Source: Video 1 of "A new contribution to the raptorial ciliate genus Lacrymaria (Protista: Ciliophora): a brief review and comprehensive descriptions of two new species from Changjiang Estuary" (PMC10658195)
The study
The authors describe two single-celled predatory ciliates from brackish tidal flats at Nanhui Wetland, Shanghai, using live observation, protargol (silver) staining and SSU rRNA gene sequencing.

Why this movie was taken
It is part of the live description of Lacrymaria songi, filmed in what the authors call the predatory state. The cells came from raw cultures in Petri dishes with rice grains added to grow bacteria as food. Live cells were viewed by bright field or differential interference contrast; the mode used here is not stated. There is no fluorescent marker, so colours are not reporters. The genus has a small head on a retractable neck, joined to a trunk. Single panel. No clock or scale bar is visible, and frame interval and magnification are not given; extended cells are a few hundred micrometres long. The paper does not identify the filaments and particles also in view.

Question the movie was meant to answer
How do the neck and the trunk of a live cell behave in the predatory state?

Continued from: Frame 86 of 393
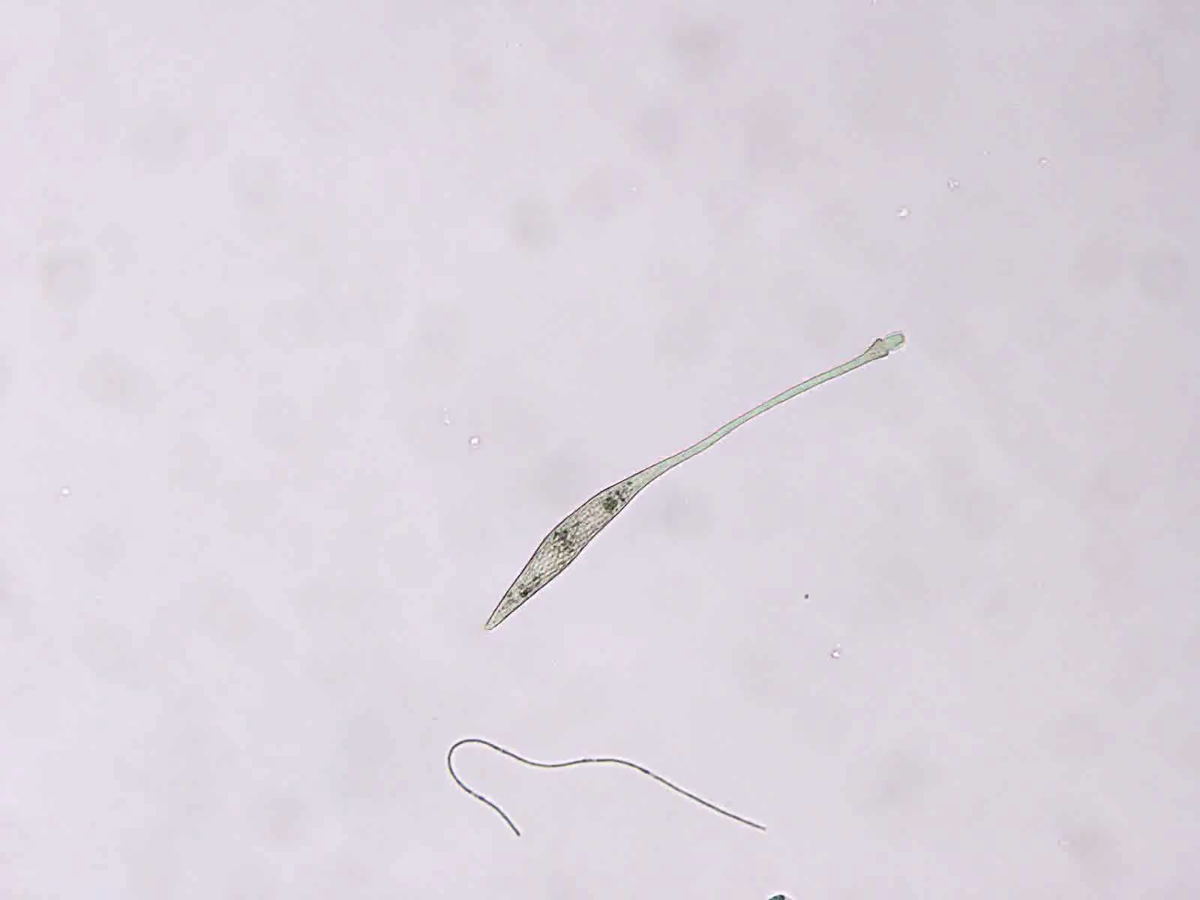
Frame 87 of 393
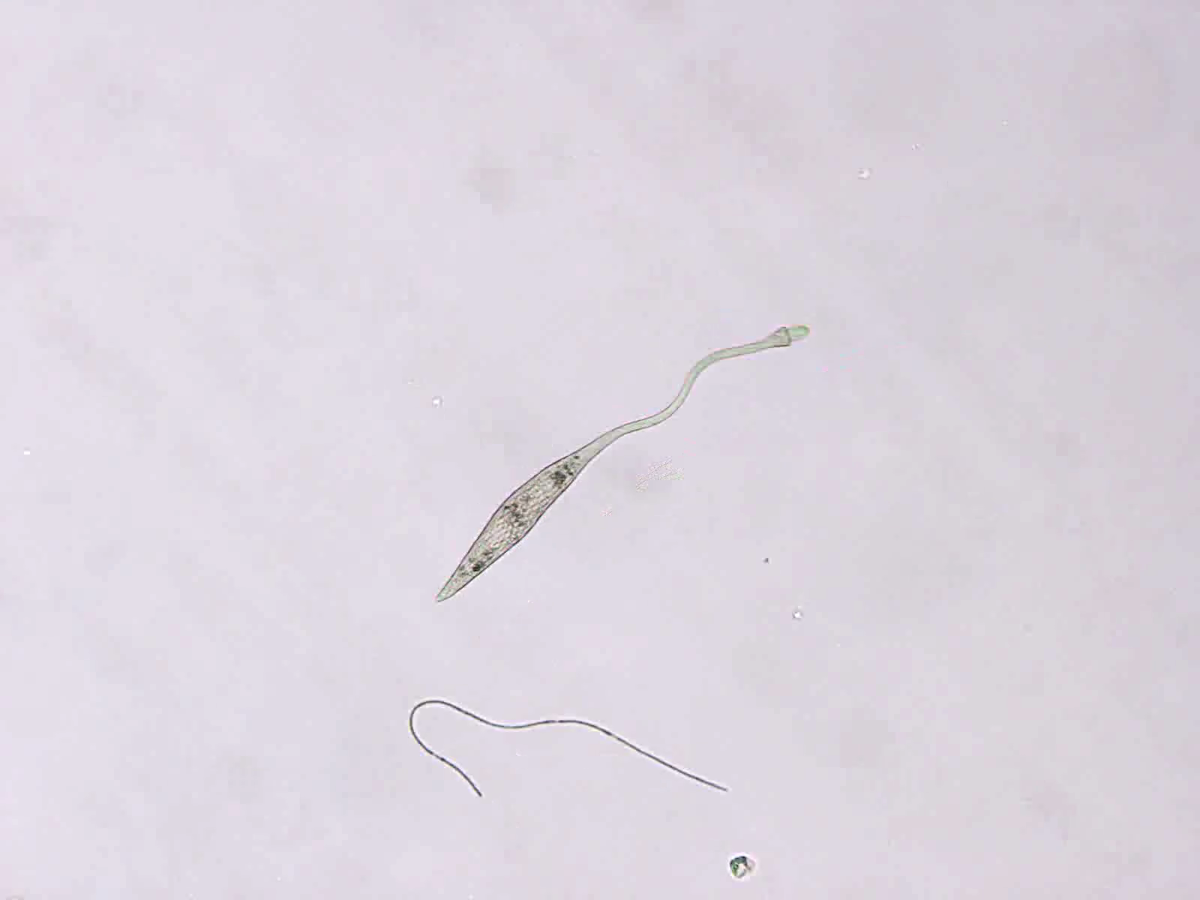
The cell's partial withdrawal deepens, and now the whole cell backs up slightly. Measured against the filament, the head draws back by about a fifth of the neck's length. The trunk slips tailward by only about a fifteenth of its own length, and its inclusions move closer together by no more than a few percent. The neck shortens along its curved path by roughly a tenth, though tilt in depth could account for part of that, and it thickens and buckles into an S midway, leaving the head pointing off the trunk's line.

Contractile fibres in the neck cortex probably act again, but a shortening neck alone should pull the trunk forward. The trunk's backward slip suggests that cilia have briefly reversed their beat on the head, the trunk or both. In other ciliates, calcium entry triggers such reversal, so one calcium signal could link backing and contraction here. Reversed head cilia would also help push the neck into its fold. No prey is visible at the head.

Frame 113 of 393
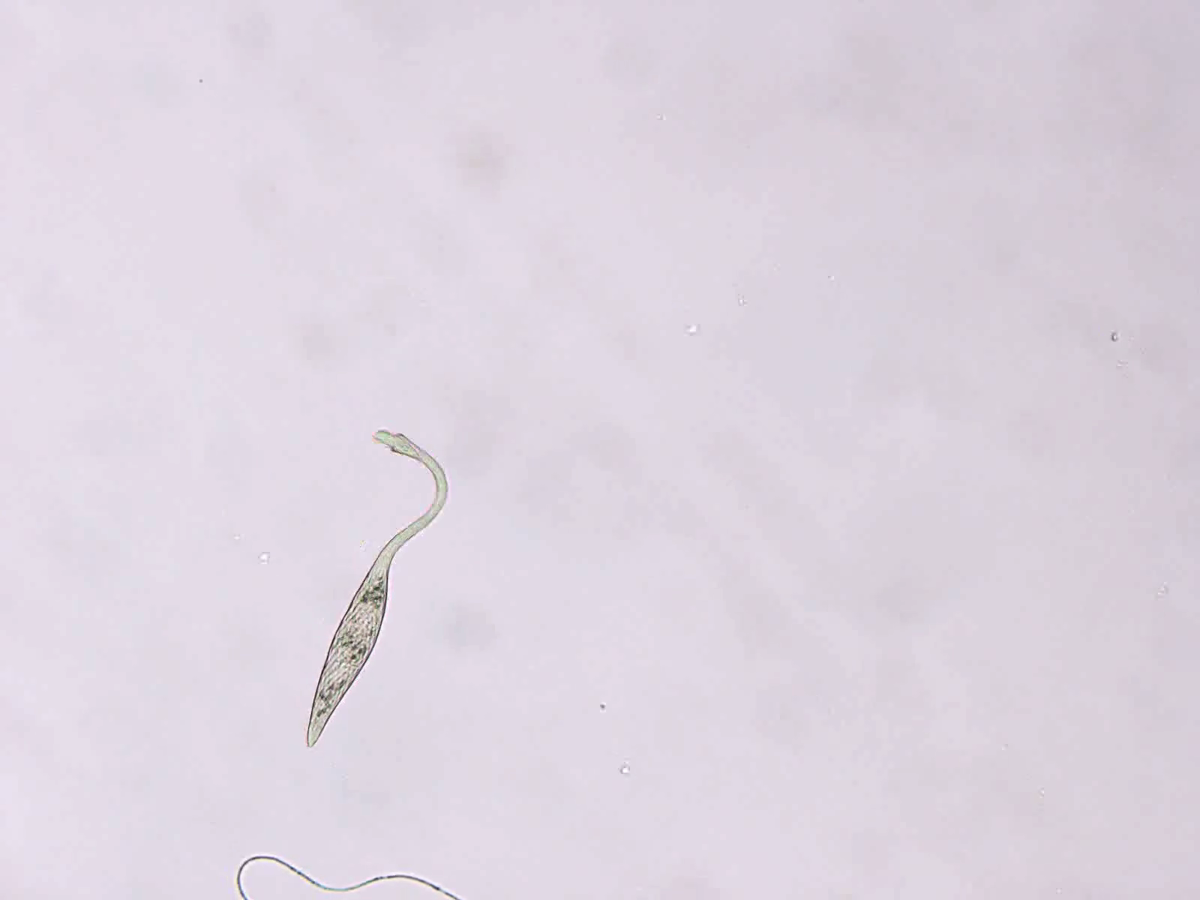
The cell scans a wide arc in steps, each reach followed by a withdrawal that also backs and shortens the trunk. The fold first deepens until the neck has lost a third of its full length, then the neck straightens, lengthens by about half and carries the tail forward by about a quarter of a trunk length. A shallower fold costs a quarter of the neck and almost no ground. The head then sweeps across, the neck regains full length and the tail advances again.

A second deep fold follows: the neck loses a third of its length and the trunk slips back by about a tenth. The head swings still farther, completing an arc of roughly 120° about the neck base, while the front trunk bends with the neck. This fits steering by the head cilia, with a flexible trunk as the drag anchor.

Finally the neck loses over a third of its length, thickens and hooks, while the trunk backs up by about a fifth of its length, the largest slip so far. Trunk inclusions move about a tenth closer together and the trunk widens, so cortical contraction probably reaches the trunk as well. This strengthens the case for ciliary reversal alongside contraction, with slip growing with the depth of the fold. No prey is visible at the head, so the trigger remains unknown.

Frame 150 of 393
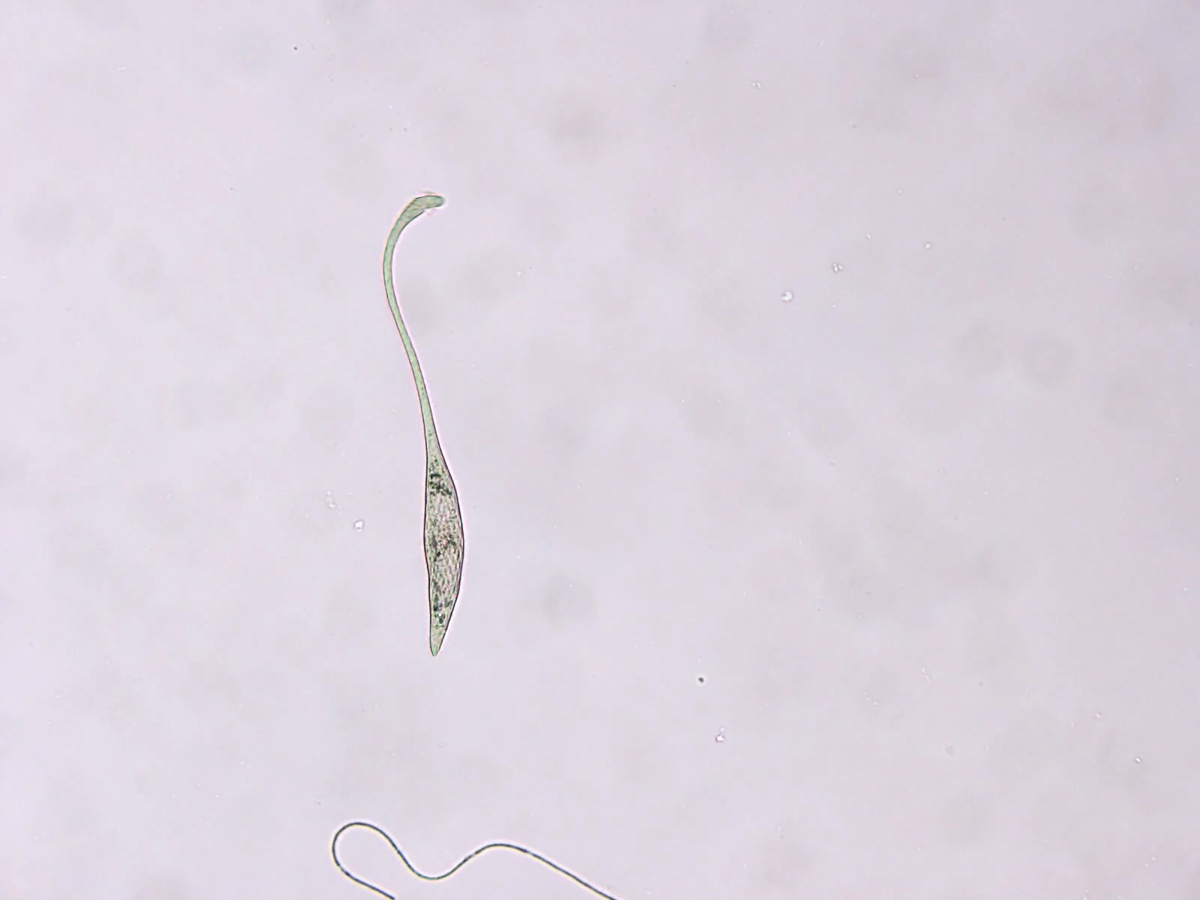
The cell runs through two large casts with folds of different depth between them, and trunk movement tracks neck length. In the first cast the neck straightens, slims and grows by over two-thirds, while the tail advances about a fifth of a trunk length against the drifting particles. Two shallow folds and a sideways sweep follow, each fold costing about a fifth of the neck and a little ground. The neck then withdraws deeply, back to about its starting length, and the trunk slips back by about a quarter of its length, to about where it began, as its inclusions close up and it widens. The second cast repeats the reach at an angle turned by about 30°; the front trunk bends toward the new line before the whole trunk straightens and follows, gaining about a third of its length.

This pairing suggests that forward ciliary beating draws out the pleated neck, and reversed beating accompanies cortical contraction. In *L. olor*, coupled ciliary reversal and contraction generate similar hunting cycles. The coupling is graded rather than all-or-none: at the end the neck folds by about a fifth and partly re-extends as the head swings to the other side, while the tail slips only slightly.

No prey is visible near the head, so an internal rhythm could drive the cycle, though unseen contact remains possible.

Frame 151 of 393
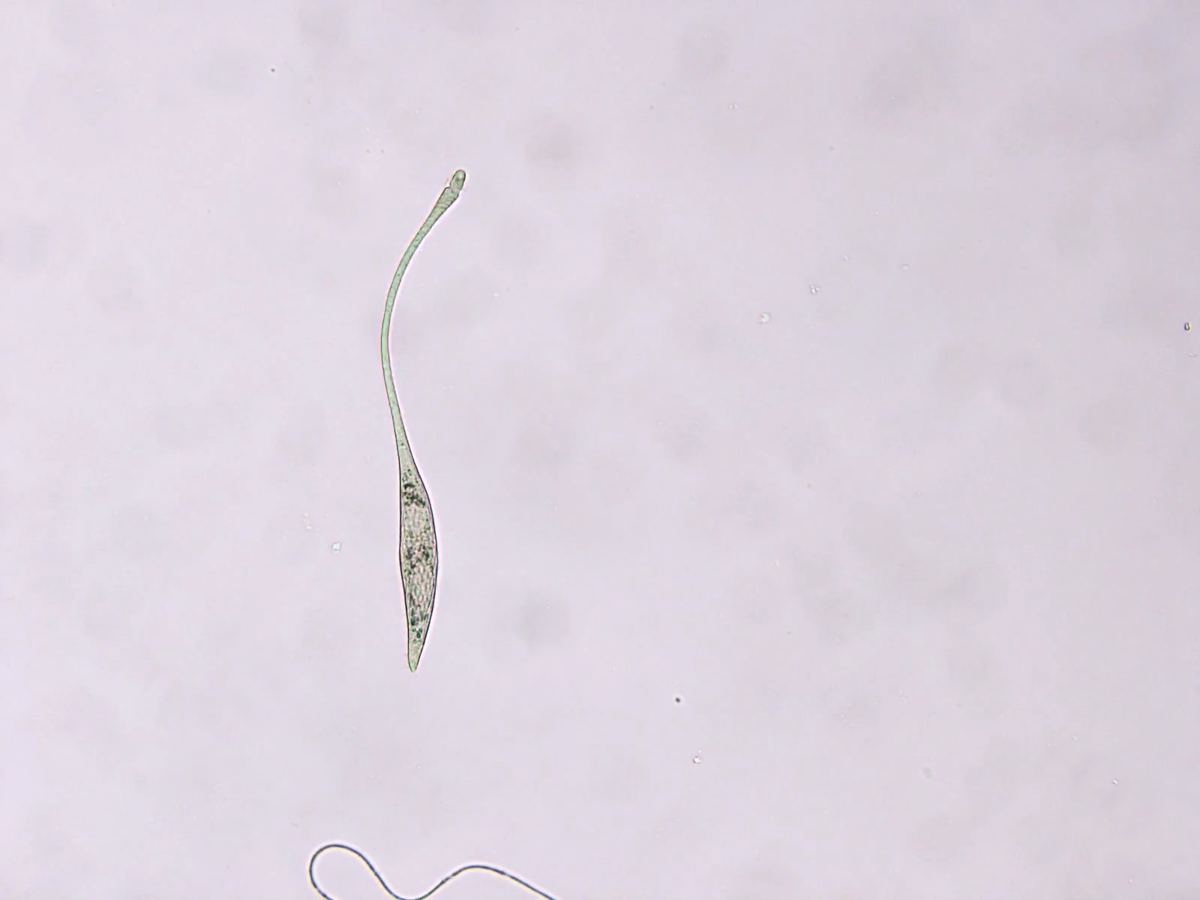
The cell starts a new reach by unbending the front of its neck, and the trunk begins to follow. Measured against the filament and particles, which drift together, the head moves forward and sideways by about a fifth of the neck's length. The tight hook behind the head opens into one broad arch, while the neck lengthens by only about a twentieth, too little to separate from a change in tilt. Most of this reach is therefore bending released rather than new pleats unfolding. Head cilia probably pull the tip toward its new heading, perhaps with elastic recoil of the bent cortex.

The tail and trunk inclusions advance by only about a twentieth of a trunk length, with the outline and inclusion pattern unchanged. This fits weak forward ciliary drive, or slight towing by the neck, without trunk contraction. The head, now clearly set off at its collar, carries no visible prey, so the cell is probably still searching.

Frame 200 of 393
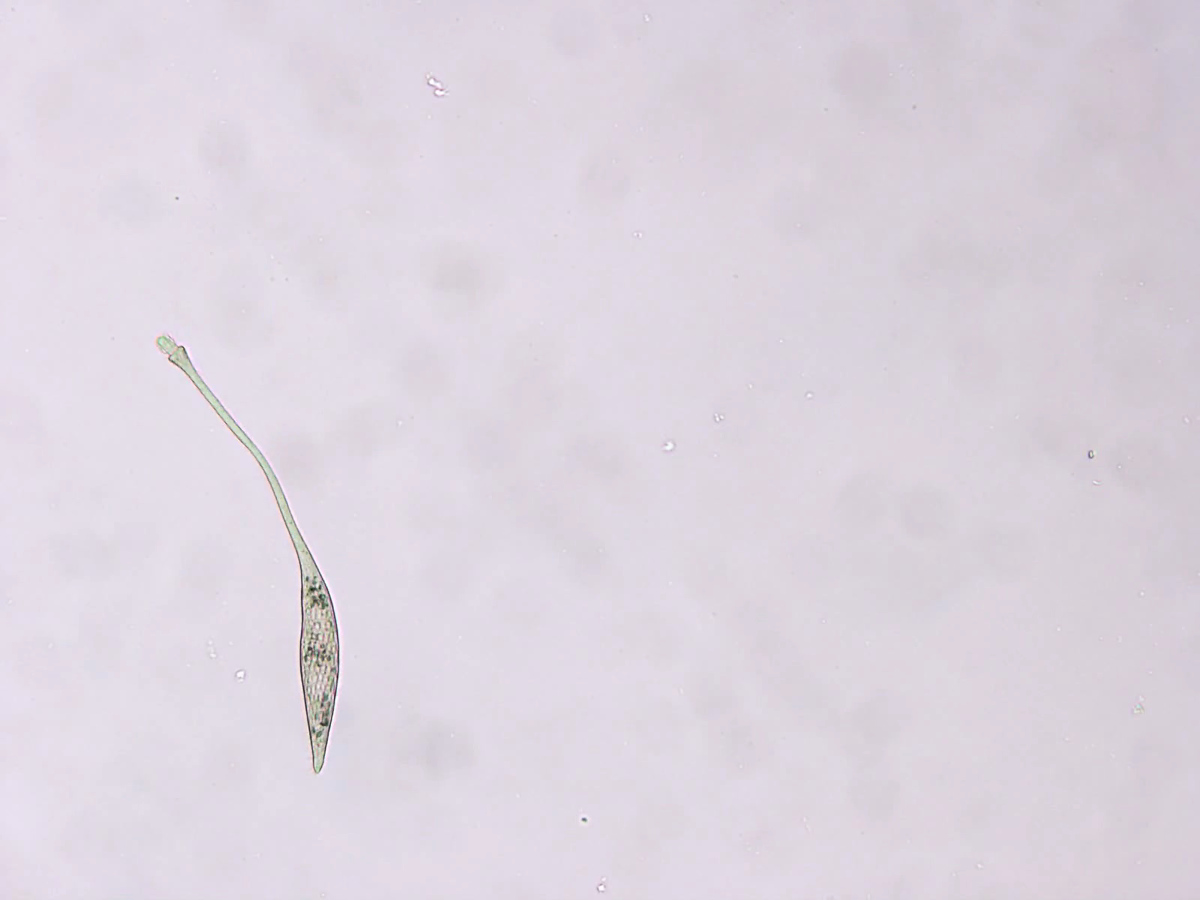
The cell casts repeatedly, and each deep withdrawal visibly involves the trunk. The first reach carries the tail forward by about a sixth of a trunk length, interrupted by a fold of the neck that costs no ground. The head then sweeps aside and back again in two quick folds, and in the deepest withdrawal the neck hooks and has lost over two-fifths of its length, while the tail slips back by about a fifth of a trunk length. The trunk becomes wider and its inclusions move about a tenth closer together, so cortical contraction probably spreads into it while cilia reverse.

Recovery is staged. The head first swings across, and the front trunk bends after it. The neck then straightens to nearly full length and the tail regains about half the lost ground. A second withdrawal follows at once: the neck loses a third of its length, the trunk slips back by nearly a fifth of its length and its inclusions close up again. The head swings to the opposite side and the neck reaches out twice more, completing an arc of about 110° and slimming the trunk. In the last frame interval the neck loses a fifth of its length with only slight backing.

Neck and trunk therefore contract together in deep withdrawals and differ mainly in degree. No prey is visible at the head, which favours an internal rhythm without excluding unseen contact.

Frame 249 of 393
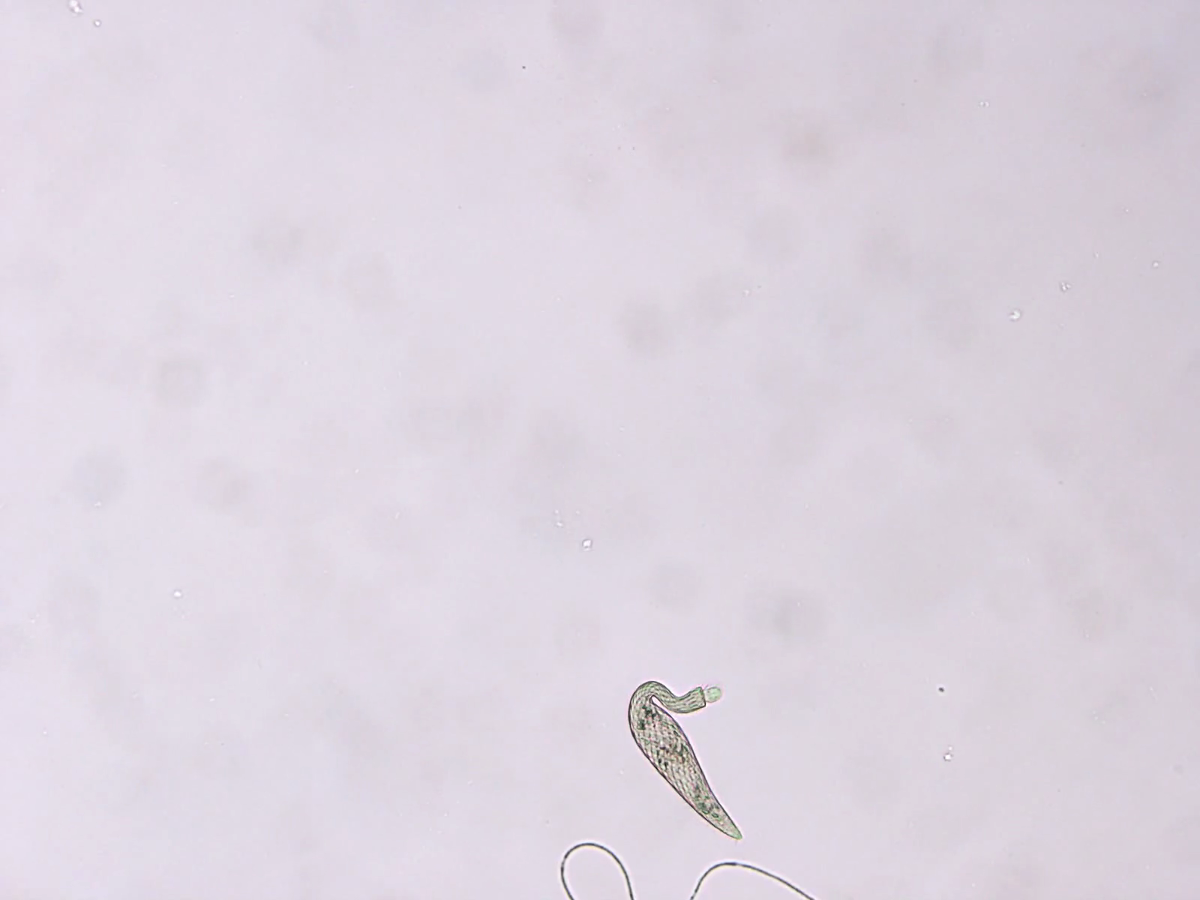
The cell switches from casting to a sustained retreat, the deepest contraction so far. First comes one more long reach: the neck swings to one side and extends fully, and the tail moves forward by about a tenth of a trunk length. The neck then shortens in steps to less than half that length, the head appears on the opposite side, and the trunk backs up. The slip comes mostly in two or three frame intervals and totals about half a trunk length. The trunk widens and its inclusions move over a tenth closer together, so contraction has probably spread through both regions, refolding the spiral pleats as cilia reverse.

The neck partly lengthens again, now doubled back beside the trunk, and the trunk barely advances before backing resumes. A head reaching tailward cannot pull the trunk straight ahead, so this does not by itself break the earlier pairing of extension with forward travel.

After further hooking and looping, the neck ends at less than half its starting length, thick and obliquely ridged. The trunk remains short and wide. Against the particles, the tail has retreated about four-fifths of a trunk length.

The visible head carries no prey. It lies against the trunk's flank more than once, but only after the deepest shortening had begun, so self-contact did not start the retreat, though it could help to prolong it. An internal rhythm remains possible.

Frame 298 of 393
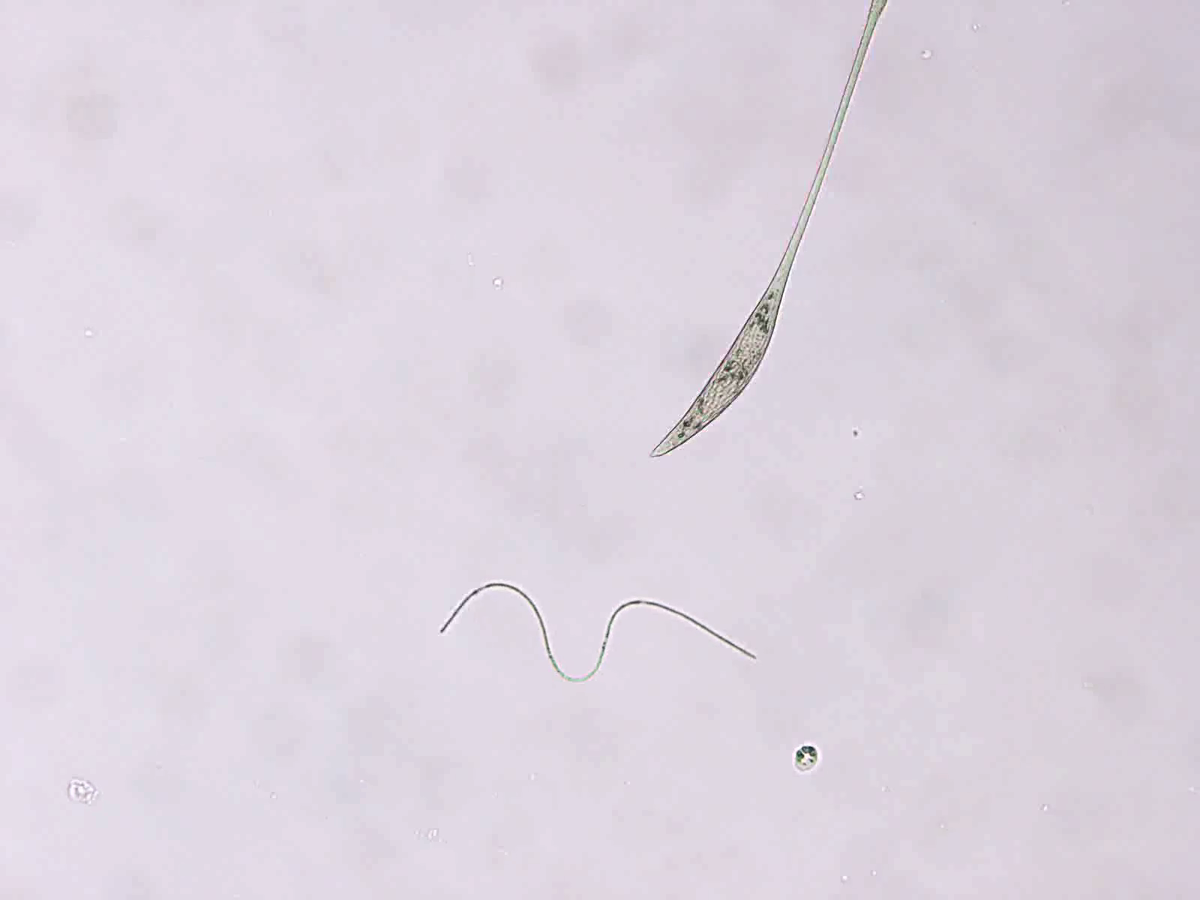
The cell reverses its deep contraction and resumes casting on a new course. The stubby neck first lies back along the trunk's flank, then swings forward and extends, and the bent trunk opens into a slimmer spindle with its inclusions spread out, consistent with relaxing contractile fibres and unfolding cortical pleats. The tail barely advances at first, then gains about two-fifths of a trunk length as the trunk swings into line, so pulling by head cilia probably leads and trunk drive may join in. Against the particles, the tail regains over half a trunk length by the end.

The recovery is interrupted. The first reach ends in a fold that costs the neck a quarter of its length, with the tail almost still and the trunk inclusions only slightly closer. After a second, long straight reach the neck hooks sideways while the tail holds nearly still. It then flips to the other side, losing about 30% of its length as the tail slips back by nearly a quarter of a trunk length. A third reach then carries the trunk forward, leaving the neck over twice its starting length.

Renewed casting argues against lasting damage. Visible heads carry no prey, but the head leaves the field at full reach, so contact there remains possible. Late in this stretch the free end of the nearby filament straightens from one frame to the next without the cell touching it, so the filament can change shape on its own.

